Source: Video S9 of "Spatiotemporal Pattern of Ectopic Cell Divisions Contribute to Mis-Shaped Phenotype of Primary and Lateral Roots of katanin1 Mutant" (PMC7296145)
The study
The authors use long-term light-sheet microscopy of living, growing Arabidopsis thaliana seedlings to compare where, when and in which orientation root cells divide in wild type (Col-0) and in ktn1-2, a null mutant lacking the microtubule-severing protein KATANIN1.

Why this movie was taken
It is the wild-type (Col-0) recording for the mature part of the primary root, in the central cylinder at the region of the first lateral root primordium; seedlings in this analysis were 5 days old. The plant stably expresses 35S::GFP:TUA6 (green), which labels microtubules, including the cortical, mitotic and cytokinetic (phragmoplast) arrays. Single panel; the root's long axis runs roughly vertically. It is probably a single median optical section rather than a projection, but the caption does not say. Imaged every 5 min; the printed clock runs from 0.0 to 9.9 h. Scale bar 50 µm; field about 438 µm wide.

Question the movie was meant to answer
Do cells of the central cylinder divide in this region during the recording and, if so, where, how often and in what orientation relative to the root axis?

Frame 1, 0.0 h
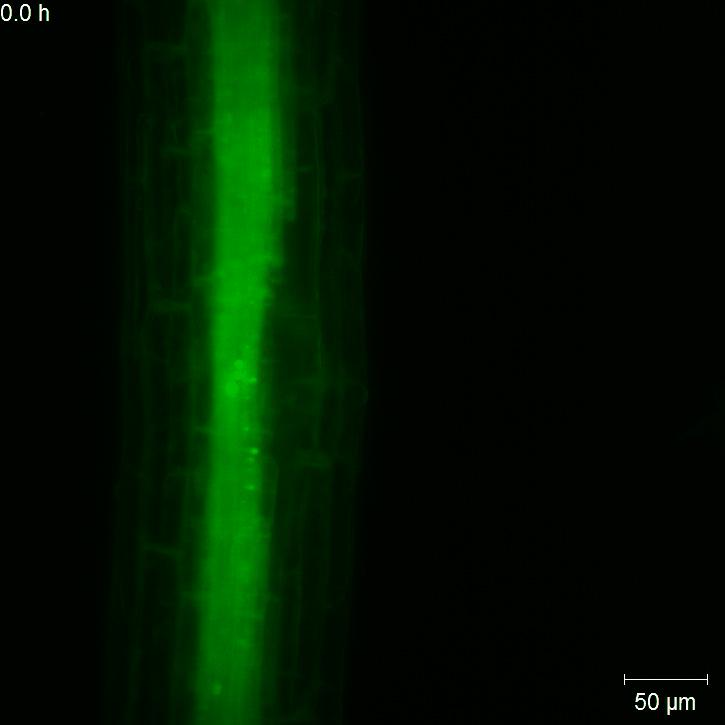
This is the mature zone of a wild-type Arabidopsis root, where epidermis, cortex and endodermis wrap a central cylinder of pericycle and vascular tissue. Most cells here have stopped elongating, but pericycle cells next to the xylem poles keep the ability to divide and can found lateral roots; procambium may also divide. GFP:TUA6 labels microtubules, so a dividing cell should replace its cortical array with a preprophase band, then a spindle, then a phragmoplast that builds the new wall. A phragmoplast lying across the root axis would add cells to a file, and one lying along it would add a file or layer. KATANIN1 severs microtubules and helps organise these arrays, so this recording is the baseline for the mutant.

At the start, the central cylinder carries far more tubulin signal than the outer tissues, probably because its narrow cells are rich in cytoplasm while the large outer cells are mostly vacuole, their long files outlined only by thin cortical cytoplasm and sparse cross-walls. One flank of the cylinder is wider and stepped, possibly pericycle cells of the first primordium. The small bright bodies inside the cylinder could be tubulin-rich cells or aggregates. I cannot identify a spindle or phragmoplast yet, and out-of-focus haze could hide one.

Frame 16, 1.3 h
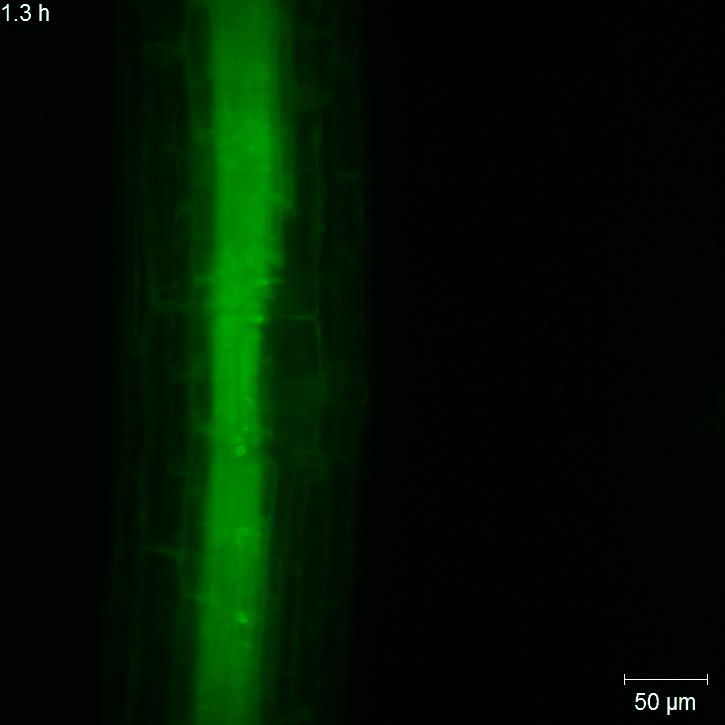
Cells inside the central cylinder are dividing, and about six partition lengthwise. Paired GFP:TUA6-rich bodies separate along the root axis, as expected of the two opposite fronts of a phragmoplast laying a longitudinal wall in a long, narrow cell. One pair, already present at the start, is about 75 µm apart by 0.9 h, one front moving shootward and one rootward if the tip points down. Farther down, a body single until 0.4 h is double by 0.5 h, and its halves lie about 40 µm apart by 1.0 h. Fronts advance at roughly 25–40 µm/h. Another rootward front stops by 0.9 h where the shootward front of that lower cell arrives and fades by 1.3 h, probably two neighbouring cells finishing at a shared end wall. At the narrowing below the stepped flank, a further body appears at 0.6 h and parts from 1.0 h.

One body level with the flank behaves differently: it never parts along the axis, becomes broader across it after 0.4 h and is gone by 0.75 h, so it may be a short transverse division.

This corrects my suggestion of tubulin-rich cells or aggregates: paired, opposite movement within stationary tissue argues against drift or passive clumps. The dividing cells are probably procambium or pericycle, both of which start longitudinal divisions in the upper part of 5-day-old roots (PMC13259593).

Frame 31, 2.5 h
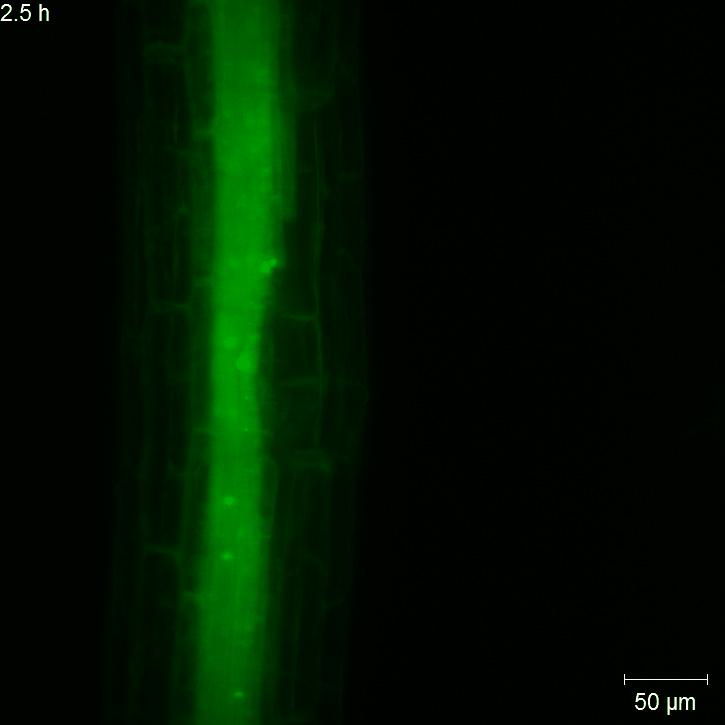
Another cell in the central cylinder divides lengthwise, and this time most of the sequence is visible. A compact GFP:TUA6-rich body appears by 1.7 h and is broader across the root axis at 2.0 h, probably a spindle or young phragmoplast. By 2.25 h it has become two bodies about 16 µm apart along the axis, and by 2.5 h they are about 34 µm apart, so each front advances at roughly 35 µm/h, close to the earlier pairs. Such fronts presumably move as microtubules disassemble behind and form ahead, extending the cell plate.

The earlier fronts finish. In the lower cell the rootward front stops and fades by 1.8 h, half an hour after its partner. The pair that began below the stepped flank ends about 45 µm apart, its rootward front by 1.6 h and its shootward one at the stepped edge by about 2.0 h. Another front enters from the rootward end by 2.1 h and moves shootward, so its partner is probably out of view.

New bodies appear at the stepped edge from 2.25 h, apparently two side by side, with no division plane visible yet. Two rounder bodies deeper inside, visible at 2.5 h, may be cells entering mitosis. I see no division in the outer tissues.

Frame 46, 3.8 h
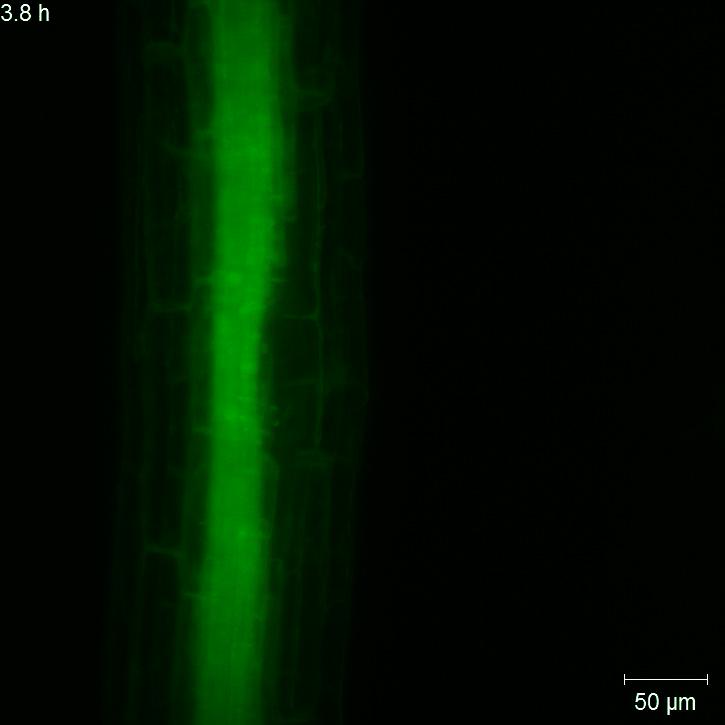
Two neighbouring cells of the central cylinder divide lengthwise almost together, confirming that the rounder GFP:TUA6 bodies at 2.5 h were cells in or entering division. By 3.0 h each body has become a pair along the root axis, and by 3.5 h the fronts of both pairs lie about 55–60 µm apart, each advancing at roughly 35–45 µm/h. The near-synchrony suggests a shared developmental cue, or cells of common ancestry cycling in step, but the movie cannot separate these.

The bodies at the stepped edge, probably two adjacent cells, also resolve into fronts parting along the axis; whether this adds a layer outward or a file sideways is unclear in this view. The earlier rootward pair reaches about 80 µm apart and fades by 3.3 h. Farther shootward, one body stays compact in place from 2.8 to 3.5 h and vanishes without parting along the axis, so its wall may be short and transverse.

A different kind of division begins at the very border of the cylinder, rootward of the flank. A body appears there at 3.25 h and parts by 3.7 h, but its fronts are only 10 µm apart at 3.75 h and move at about 10–15 µm/h; a similar body lies shootward of it, also at the border. Short cells here would fit a lateral root primordium.

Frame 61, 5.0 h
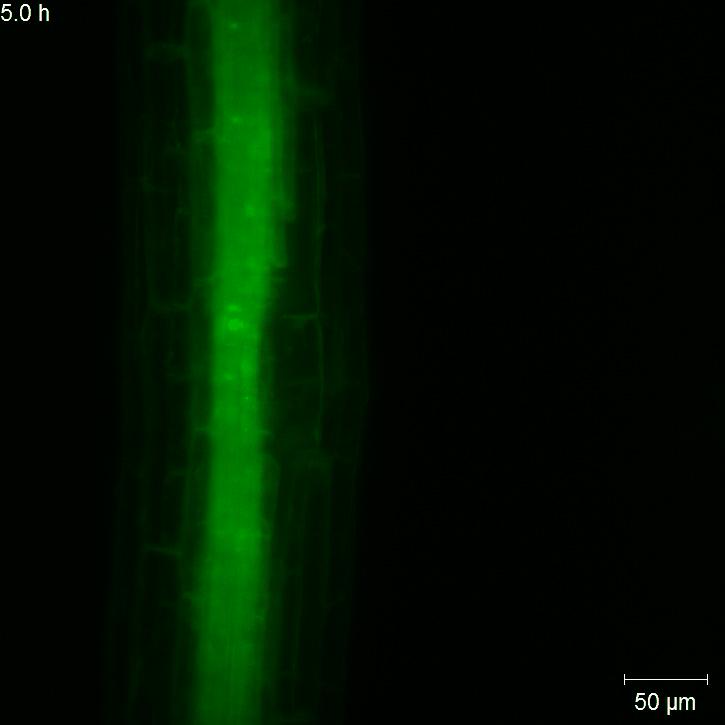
Division continues on two fronts: long cells inside the central cylinder, and short cells at its border. Inside, after a gap in new long divisions, a cell far shootward forms a GFP:TUA6 body by 4.0 h that parts to about 57 µm by 5.0 h, each front advancing at 35–40 µm/h. Two close neighbours along the axis form bodies by 4.2 h, probably spindles or young phragmoplasts. The rootward one is double by 4.6 h, about 8 µm apart, and its rootward front then moves at roughly 40 µm/h, again fitting a longitudinal cell plate. Its shootward front runs into the other neighbour, which elongates along the axis at 4.75–4.9 h, so I cannot assign every body.

A further cell, level with the stepped flank, stays single until 4.75 h, shows two lobes about 5 µm apart at 4.8 h and leaves only a weak trace displaced rootward at 5.0 h. Its division plane is uncertain; it never forms a clearly widening pair.

At the border rootward of the flank, the two divisions already begun widen slowly, the first to about 15 µm by 4.1 h. A third body, slightly farther outward, appears at 4.1 h, parts at 4.4 h and is about 22 µm apart at 4.8 h. Such short longitudinal plates in cells only about 20–25 µm long fit primordium cells, in which periclinal divisions add layers (PMC8227676), although no marker identifies them.

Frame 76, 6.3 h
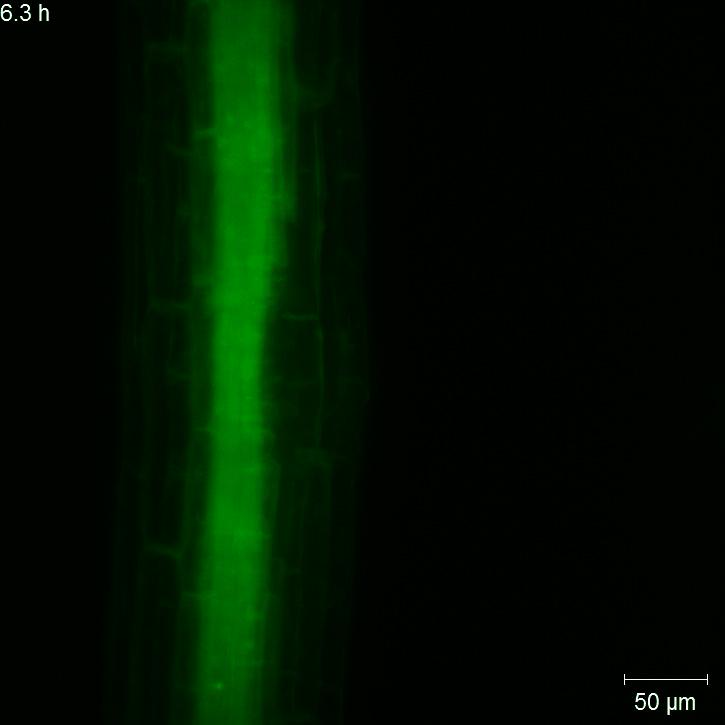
The second group of long dividing cells leaves cytokinesis one after another, while the border of the cylinder keeps dividing. The GFP:TUA6 bodies of the two close neighbours are nearly gone by 5.2 h. In the cell far shootward, the rootward front stops by 5.2 h and the shootward front leaves the view at about 5.4 h. One rootward front moves on at roughly 40 µm/h and fades near 5.6 h, leaving the middle of the cylinder nearly uniform. Phragmoplast microtubules presumably disassemble once the cell plate fuses with the parental wall, and cortical arrays then re-form, but neither step is resolved here.

At the border rootward of the stepped flank, another small body appears at about 5.1 h, parts by 5.4 h and reaches roughly 17 µm by 5.75 h, each front moving at only about 15 µm/h. A further one forms slightly rootward of it at 6.1–6.3 h. Repeated short divisions in this one patch strengthen the case for a lateral root primordium.

At the rootward end, one small front enters view by 5.8 h and moves shootward at about 40 µm/h, like the one at 2.1 h. It is probably half of a longitudinal phragmoplast whose partner lies out of view. So this interval is quieter inside the cylinder but not free of division.

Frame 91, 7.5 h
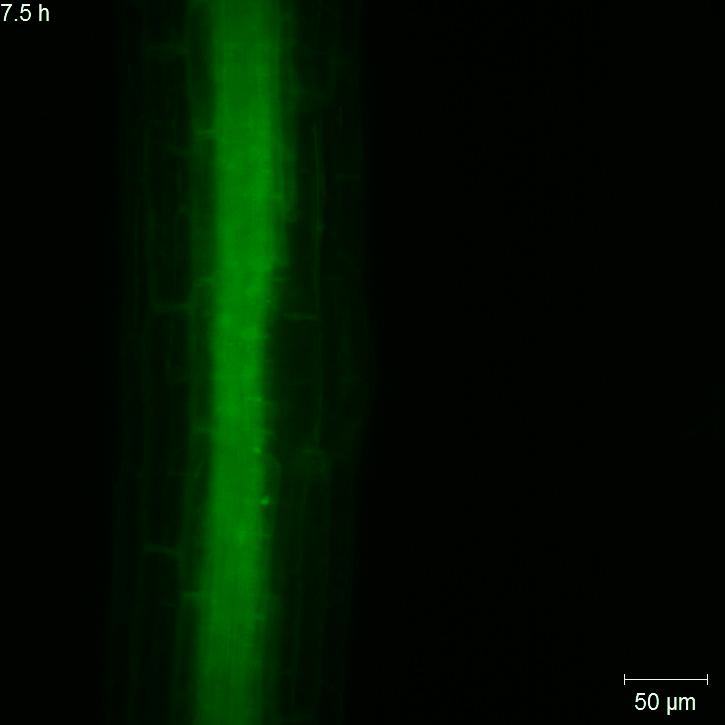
A third group of long cells in the central cylinder divides, again lengthwise. Two lie near one another along the cylinder's edge, rootward of the stepped flank; this position suggests pericycle, though outer procambium would also fit. One shows a compact GFP:TUA6 body by 6.5 h, the other by 6.7 h. By 7.2 h the leader's fronts are about 20 µm apart, but its shootward front then fades after advancing only about 10 µm, while the rootward one continues at roughly 25 µm/h. The later pair reaches about 30 µm by 7.5 h. The leader's plate therefore probably started nearer the shootward end of its cell, unless that front left focus.

Deeper in the cylinder, another body is broad across the root axis at 6.8–7.1 h, then parts axially to about 16 µm by 7.3 h. This fits a transverse spindle, which would precede a longitudinal wall, but a young phragmoplast is equally possible.

At the border where short cells divided earlier, one pair parts from 6.4 h to about 24 µm by 7.0 h, and another parts from 7.1 h to about 21 µm by 7.5 h. The cylinder edge and root surface beside them have begun to bulge outward by a few micrometres, as expected of a young primordium pushing on the tissue over it.

The front from the rootward end is gone by 7.3 h, probably completing its plate.

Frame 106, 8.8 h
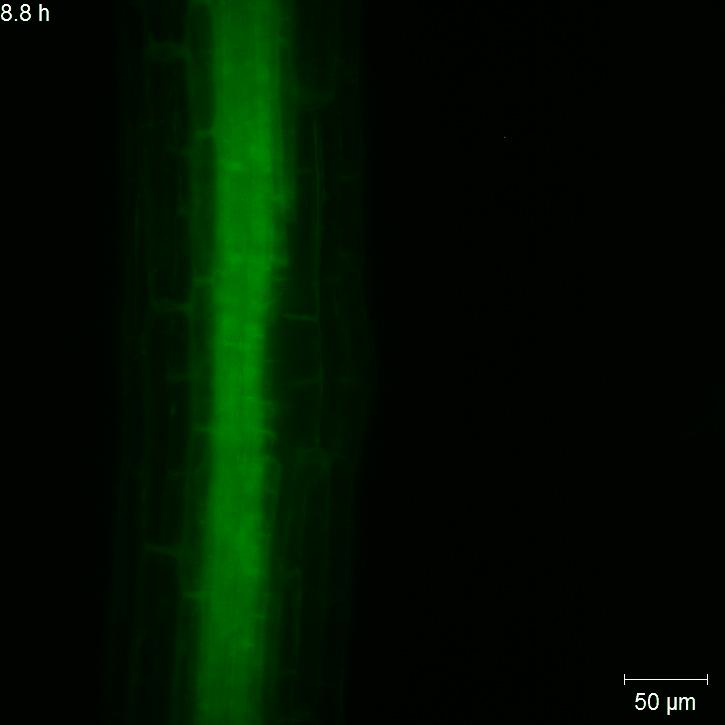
The third group of cells in the central cylinder finishes dividing, and another cell begins, all apparently lengthwise. Along the cylinder's edge, the later pair of GFP:TUA6 fronts widens from about 30 to 40 µm by 7.7 h. The rootward fronts are gone by about 7.9 h, while one shootward front continues to about 8.2 h, suggesting that the two ends of a cell plate need not finish together.

Deeper inside, a brighter pair lies about 37 µm apart at 7.7 h and 53 µm at 7.9 h, each front advancing at roughly 30 µm/h, and has faded by 8.2 h. It continues directly from the deep cell seen at 7.3 h, so its dimming then did not mark the end of cytokinesis.

Level with the stepped flank but inside the cylinder, a compact body stays in place from 7.6 to 8.0 h, probably a spindle or young phragmoplast. Fainter fronts then part from its position, about 38 µm apart by 8.5 h and 54 µm by 8.8 h, each advancing at about 35 µm/h.

At the border rootward of the flank, the last short pair reaches about 25 µm and fades by about 7.75 h; I see no new one there. The outward bulge beside it is still present, so the divisions and the local swelling occur at the same place, though the movie does not show that one causes the other.

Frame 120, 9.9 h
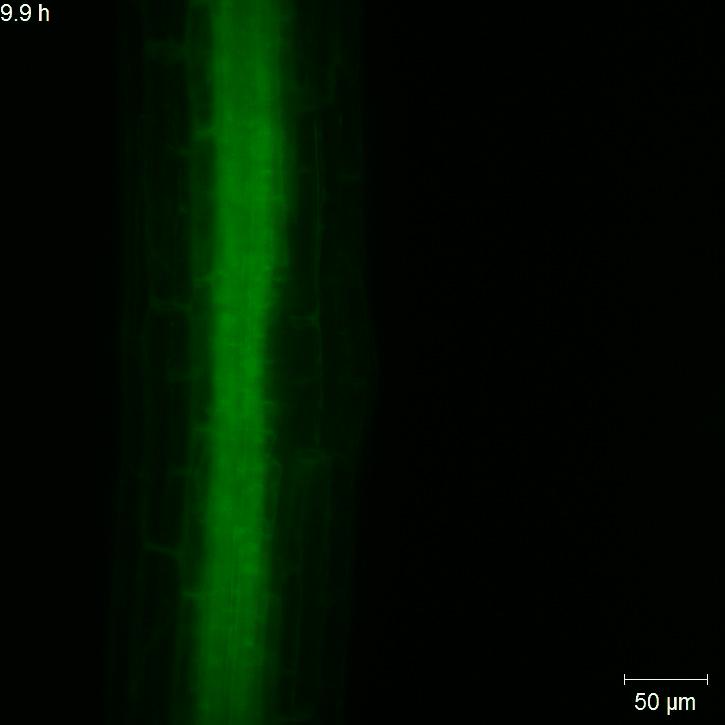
The last dividing cell leaves cytokinesis, and I detect no new division anywhere in view to the end. The pair of GFP:TUA6 fronts level with the stepped flank reaches nearly 60 µm by 8.9 h and is gone by 9.2 h, probably because its cell plate has reached the end walls. Outer cross-walls stay recognisable, so a large focus shift is unlikely, though dimmer signal and haze could hide a weak spindle. One quiet hour need not mean the tissue has stopped.

Over the recording, about 20 long cells of the cylinder divided lengthwise, which would add files or layers, not length; procambium and pericycle are the likely sources. At least two other bodies never parted along the axis and may be short transverse divisions. Six further, shorter divisions took place in one patch at the cylinder's border, rootward of the stepped flank, their fronts ending only about 15–30 µm apart.

At this patch the cylinder edge and root surface end roughly 3 µm farther out than at the start, while the opposite edge of the cylinder has not moved. Together these fit a young lateral root primordium gaining cells and beginning to push outward. The stepped flank itself, which I first considered, has not visibly changed. Cell plates are unresolved, so periclinal and radial longitudinal planes cannot be told apart.

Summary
In this mature zone, the central cylinder of the wild-type root keeps producing cells, mostly by longitudinal division. Each dividing cell forms a compact GFP:TUA6 body, probably a spindle or young phragmoplast, which splits into two fronts that separate along the root axis. This fits a phragmoplast building a longitudinal wall from within a long, narrow cell toward both ends. In the long cells most fronts advance at about 20–45 µm/h, and pairs end roughly 45–90 µm apart, probably as the cell plate meets the end walls. Such divisions add files or layers without adding length. They are probably procambium or pericycle, which begin periclinal divisions in the upper part of 5-day-old roots (PMC13259593), although neither is marked here.

A second population divides in one patch at the border of the cylinder, rootward of the stepped flank. From 3.25 to 7.75 h, six short divisions occur there; where they can be followed their fronts move more slowly, about 10–18 µm/h, and end about 15–30 µm apart. The cylinder edge and root surface beside this patch move outward by roughly 3 µm, mostly after about 6 h, while the opposite edge of the cylinder stays put. This is probably the young lateral root primordium gaining cells and starting to push outward. I see no clear division in the cortex or epidermis.

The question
Yes, cells of the central cylinder divide: about 20 long cells plus six short border cells in 9.9 h, spread along the visible cylinder. New divisions begin throughout the first 8 h, and none is detected afterwards. Nearly all are longitudinal, with fronts separating parallel to the root axis. At least two compact bodies, at 0.1–0.7 h and 2.8–3.5 h, never part along the axis and may be transverse divisions; a third, at 4.2–5.0 h, is uncertain. The count is approximate because fronts overlap or enter from outside the view. Cell plates are unresolved, so periclinal and radial longitudinal walls cannot be separated. The companion three-dimensional rendering of this root (Video S10) shows the long tracks at differing depths, and compact spots without trails where bodies did not part.

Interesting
1. Fronts in the short border cells move at about half the speed of those in the long cells. Smaller cells may build their plates more slowly, or the fronts may be tilted in depth so that the projected speed is too low. Confidence is moderate for the difference, low for the cause. Tracking fronts in three dimensions, with cell length measured, would decide, and would show whether katanin loss slows both equally.

2. The two ends of one cell plate often finish separately: in one cell the shootward front ends by 1.3 h and the rootward one near 1.8 h, and in another the shootward front stops after about 10 µm at 7.2 h while its partner continues to 7.8 h. Division may start off-centre, perhaps following nuclear position, or one front may leave focus. Confidence is moderate. Imaging nuclei, plate membrane and microtubules together in three dimensions would decide.

3. Short divisions and outward bulging coincide at the border patch. Periclinal divisions may add layers that push outward, or cell swelling may come first. Confidence is moderate that this is the primordium, low on cause. Following the site for another day with pericycle and membrane markers would test it.

4. Two neighbouring cells divide almost together at 2.5–3.5 h. A shared hormonal cue or common ancestry could explain this; chance could too. Confidence is low. Longer recordings with cell-cycle and hormone reporters, compared with random timing, would test it.

